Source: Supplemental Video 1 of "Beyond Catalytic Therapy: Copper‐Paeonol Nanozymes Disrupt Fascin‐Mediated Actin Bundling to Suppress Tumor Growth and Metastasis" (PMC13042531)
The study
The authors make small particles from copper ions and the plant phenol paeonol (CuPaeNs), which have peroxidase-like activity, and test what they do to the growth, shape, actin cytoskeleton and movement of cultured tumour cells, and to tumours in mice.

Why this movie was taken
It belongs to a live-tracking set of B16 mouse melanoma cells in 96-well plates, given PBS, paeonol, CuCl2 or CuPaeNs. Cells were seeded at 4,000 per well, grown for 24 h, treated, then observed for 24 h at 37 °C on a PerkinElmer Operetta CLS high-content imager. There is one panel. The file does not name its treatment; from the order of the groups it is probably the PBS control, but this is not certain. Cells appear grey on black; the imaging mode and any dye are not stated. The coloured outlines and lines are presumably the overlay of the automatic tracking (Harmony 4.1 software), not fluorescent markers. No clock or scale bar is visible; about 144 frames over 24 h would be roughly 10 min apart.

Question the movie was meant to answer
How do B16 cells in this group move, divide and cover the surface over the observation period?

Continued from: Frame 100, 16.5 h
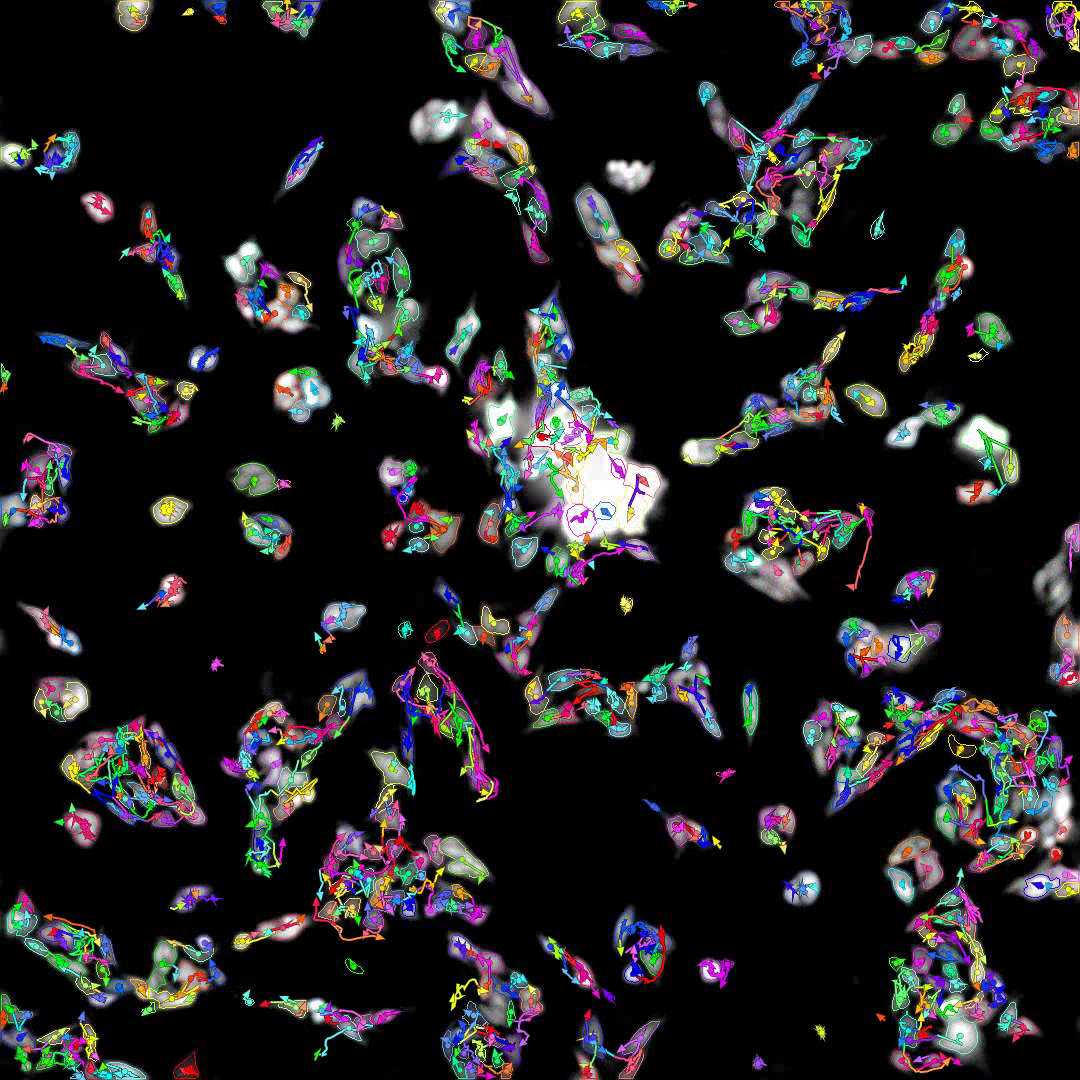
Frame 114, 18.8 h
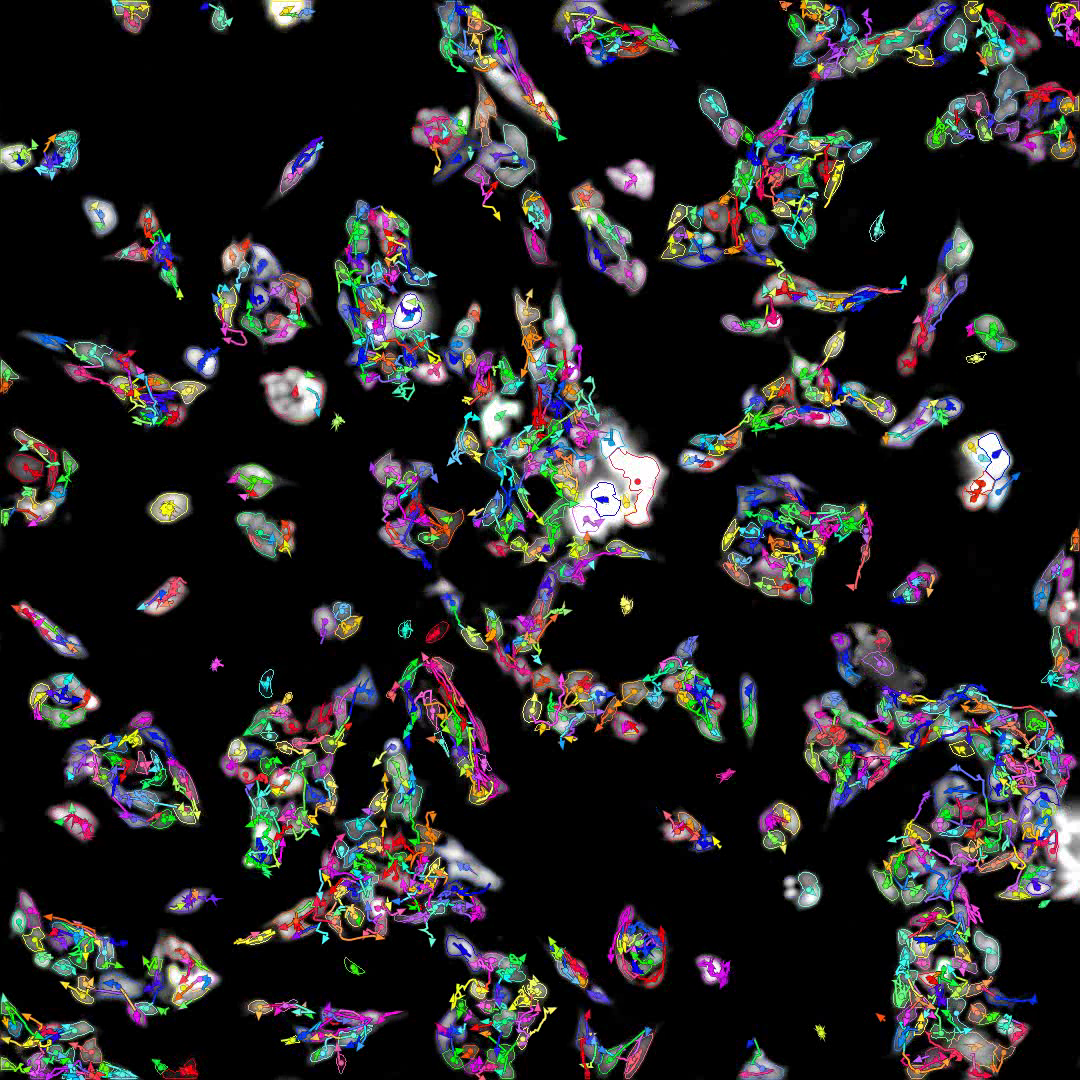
The central bright mass now behaves like an aggregate sitting against the star-shaped group. Its saturated area falls to about a third by 17.5 h as it draws to the group's outer side, and elongated, attached cells reappear where it had hidden them. By 18.8 h it has partly brightened and enlarged again, which fits a loose mass that rolls and changes thickness better than one that is steadily compacting or flattening.

Right of the lower centre, a small group brightens and blurs until 17.3 h, then fades to a patchy remnant by 18.5 h. Its left part keeps recognisable cell bodies throughout, so a loose clump passing over it fits better than lysis of the whole group.

The attached B16 cells multiply and link into strands. In the colony below the centre, one cell rounds at 16.5 h and is two spheres at 16.7 h, and another pair appears at 17.7 h; the daughters join a ring of cells around a darker middle. The star's lower tail meets the groups below, and the branched group to its right gains an oval neighbour, probably by protrusion and new cell-cell contact.

The compact body left of centre does not simply contract again: it grows broader, with bright rounded units at its upper margin at 17.7 h. That supports added cells over reversible blebbing. Much surface is still bare.

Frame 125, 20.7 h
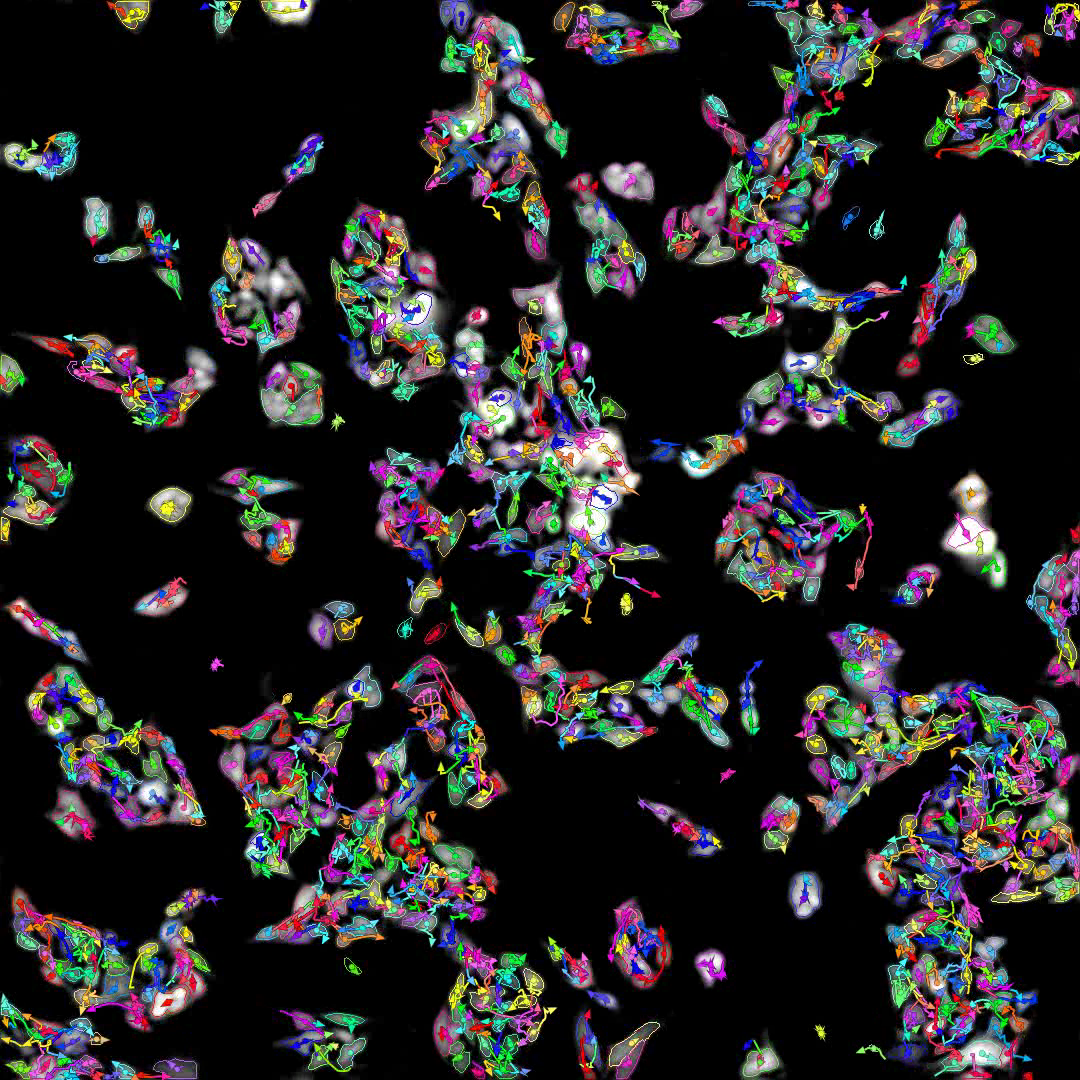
The attached B16 cells are now joining local groups into larger networks, by division as well as by short-range protrusion. At the free tip of the upper-centre cluster, a cell is a bright sphere at 19.0 h, two spheres at 19.2 h, and both have flattened against their neighbours by 19.5 h. Because the daughters respread where the mother stood, each division pushes the edge of a group a little further over bare surface. In the upper right, the branched cluster bridges to the strand above it and nears the one below, while lower-left clusters merge into an open mesh.

Fading has not meant wholesale death: the patchy group above the lower-right network has clear cell bodies from 19.2 h and bridges to that network by 20.7 h. This weakens the lysis idea further, though cells arriving from outside could contribute. The compact body left of centre keeps enlarging and resolves into many small units, which favours a colony growing in place over a single cell that contracts and respreads.

The bright clump at right moves down with one small body and leaves another behind at 19.5 h, then returns to touch it by 20 h, suggesting weak adhesion. The central aggregate's bright area falls again, though unevenly, and a bright mass at the lower-right edge disappears early, probably by drifting off. Bare surface persists between the networks.

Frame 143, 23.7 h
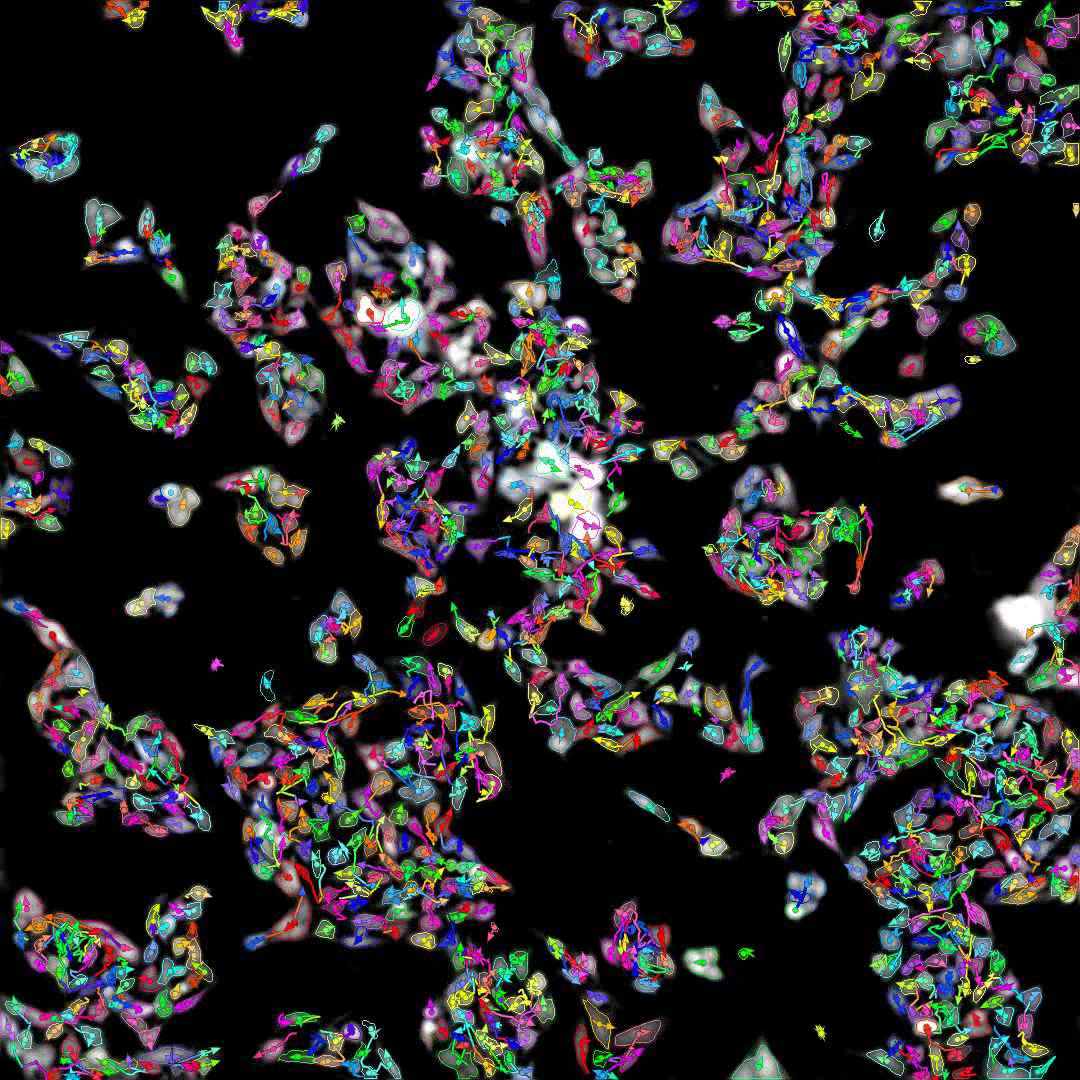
Over the last three hours the attached B16 cells close gaps within and between neighbouring groups by dividing and by short-range spreading. At the lower edge of the field, a cell in the bottom-centre colony rounds up at 22.3–22.5 h, splits into two spheres at 22.7 h, and both flatten back into the colony by 23 h; similar events occur in several patches. The lower-left mesh becomes a broader, fuller sheet, the upper-centre cluster extends a strand to the group at its right, and the two left-centre islands join each other. The cells in these patches are smaller and more tightly packed than the first spread cells were, as expected when division outpaces spreading.

The bright clump at right separates the two behaviours cleanly. By 22.7 h it leaves behind a small companion, which elongates into a spindle and stays put, while the clump itself, with a second small body still attached, reaches the right-edge group by 23.2 h. The left-behind companion was evidently adherent; the clump probably drifted or rolled.

The central mass persists, fluctuating in brightness and shifted inward. Two isolated compact bodies, one far left and one right of the lower centre, enlarge and become lobed, so they are probably compact colonies; blebbing alone would not add area. The surface ends only about 40% covered, in connected patches rather than a monolayer.

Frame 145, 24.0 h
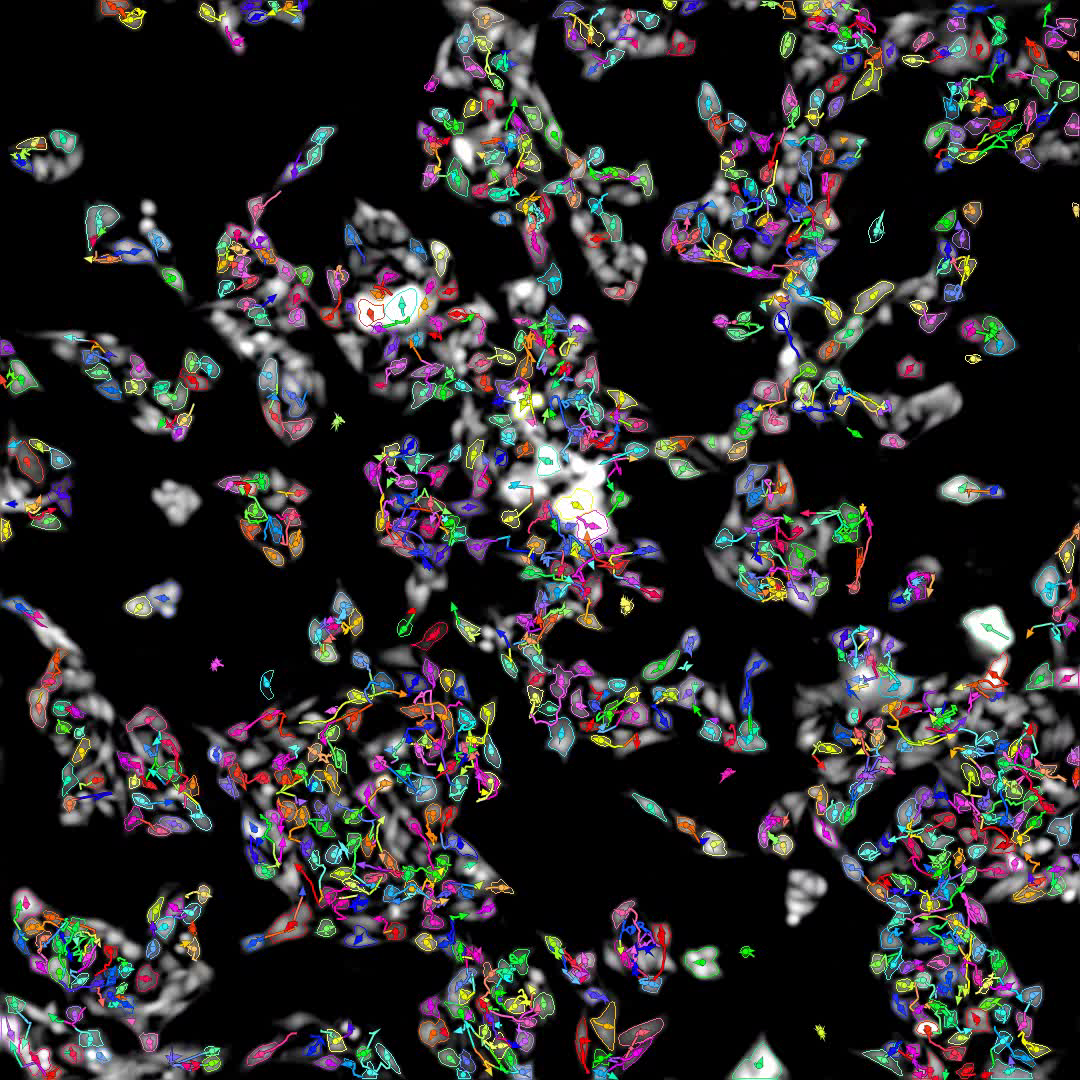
Over these last 20 minutes the attached B16 cells stay largely in place, while the bright clump fails to lodge. It leaves the right-edge group and moves about one of its own widths toward the upper margin of the lower-right network, and the small body on its underside travels with it. The spread cells around it mostly hold position, so drift or rolling still explains this better than crawling.

Many cells lose their tracking outlines, but their bodies remain, so this is an analysis effect rather than death or detachment. With less overlay, the two isolated lobed bodies look like several rounded units each, heaped together rather than spread. Small colonies whose cells adhere to each other more than to the surface would look like this; blebbing is the weaker alternative.

The movie ends with B16 cells in dense, connected patches that cover about 40% of the field, nearly three times the area at the start, separated by bare surface. The divisions followed earlier account for at least part of this gain, but a treatment effect cannot be read from this panel alone.

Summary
B16 melanoma cells grip the surface through adhesions, push out actin-driven protrusions and contract with myosin, so each can spread, round up and respread. Cells entering mitosis also loosen their grip and round up (PMC10104879). This is general knowledge; the movie shows shapes, not molecules.

At 0 h the cells are mostly single or in loose groups and cover about 14% of the field. They divide from the first half hour: a cell rounds, brightens, pinches into two spheres and the daughters flatten beside it, often within about 30 minutes. Cover rises slowly at first (about 16% at 6 h, 18% at 9 h), then faster (about 25% at 14.7 h, 34% at 20.7 h). Because daughters mostly stay beside their mothers, single cells and pairs become colonies in place. Bright clumps shift independently of spread neighbours, and a large mass appears in the central group at 15.3–15.7 h, probably by settling from above.

From about 18 h local groups merge into networks, and by 20.7–24 h these fill into dense patches. About 60% of the surface is still bare at 24 h, so the culture never becomes a monolayer.

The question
The movie answers much of this. Cells move mostly over short distances, repeatedly making and breaking contacts. They cover the surface by dividing in place and by enlarging and joining local patches, so cover rises nearly threefold.

Division is seen directly, for example in an isolated pair below the centre (about 4 and 6 h), an isolated body left of centre (13.3 and 14.7 h), the upper-centre cluster (19.2 h) and the bottom-centre colony (22.7 h). Not every division can be followed, so there is no division rate. Merged outlines and whole-path tracks prevent reliable speeds.

The treatment is unnamed. In the companion movies, two other panels also fill in strongly (about 10 to 24–28% and 15 to 45% cover), while Supplemental Video 2 rises only from about 14 to 22%. This panel therefore behaves like the well-growing ones, as a control should, but with single unlabelled fields no treatment effect can be judged.

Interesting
1. Isolated bodies grow into colonies where they stand, but in two forms. The body left of centre flattens into a loose group of many cells, while two others, one far left and one right of the lower centre, enlarge roughly 2.5–4-fold in area and stay heaped. The heaped ones may adhere more to each other than to the surface. Confidence: high that cells are added in the first, moderate in the others, low for the cause. Test: nuclear H2B reporter, membrane dye, a caspase sensor and adhesion labels.

2. Several groups form loops around a dim or bare centre, such as the right-centre cluster (14.7–20.7 h) and lower-left mesh (20.7 h), and the mesh later fills. Cells may hold bridges under tension before division or spreading closes the gap. Confidence: high for the shape, low for the mechanism. Test: label actin and adhesions, cut bridges by laser, and inhibit myosin or proliferation separately.

3. Bright clumps cross several cell widths between frames (0.7–1.8 h, 3.8–4.2 h), and one near the right edge leaves behind an adherent companion and carries another small body with it (19.5–24 h). Loose aggregates might reseed cells elsewhere. Confidence: high for drift, low for reseeding. Test: z-stacks with viability dye, gentle washing, and mixed-colour cells to trace where detached cells settle.

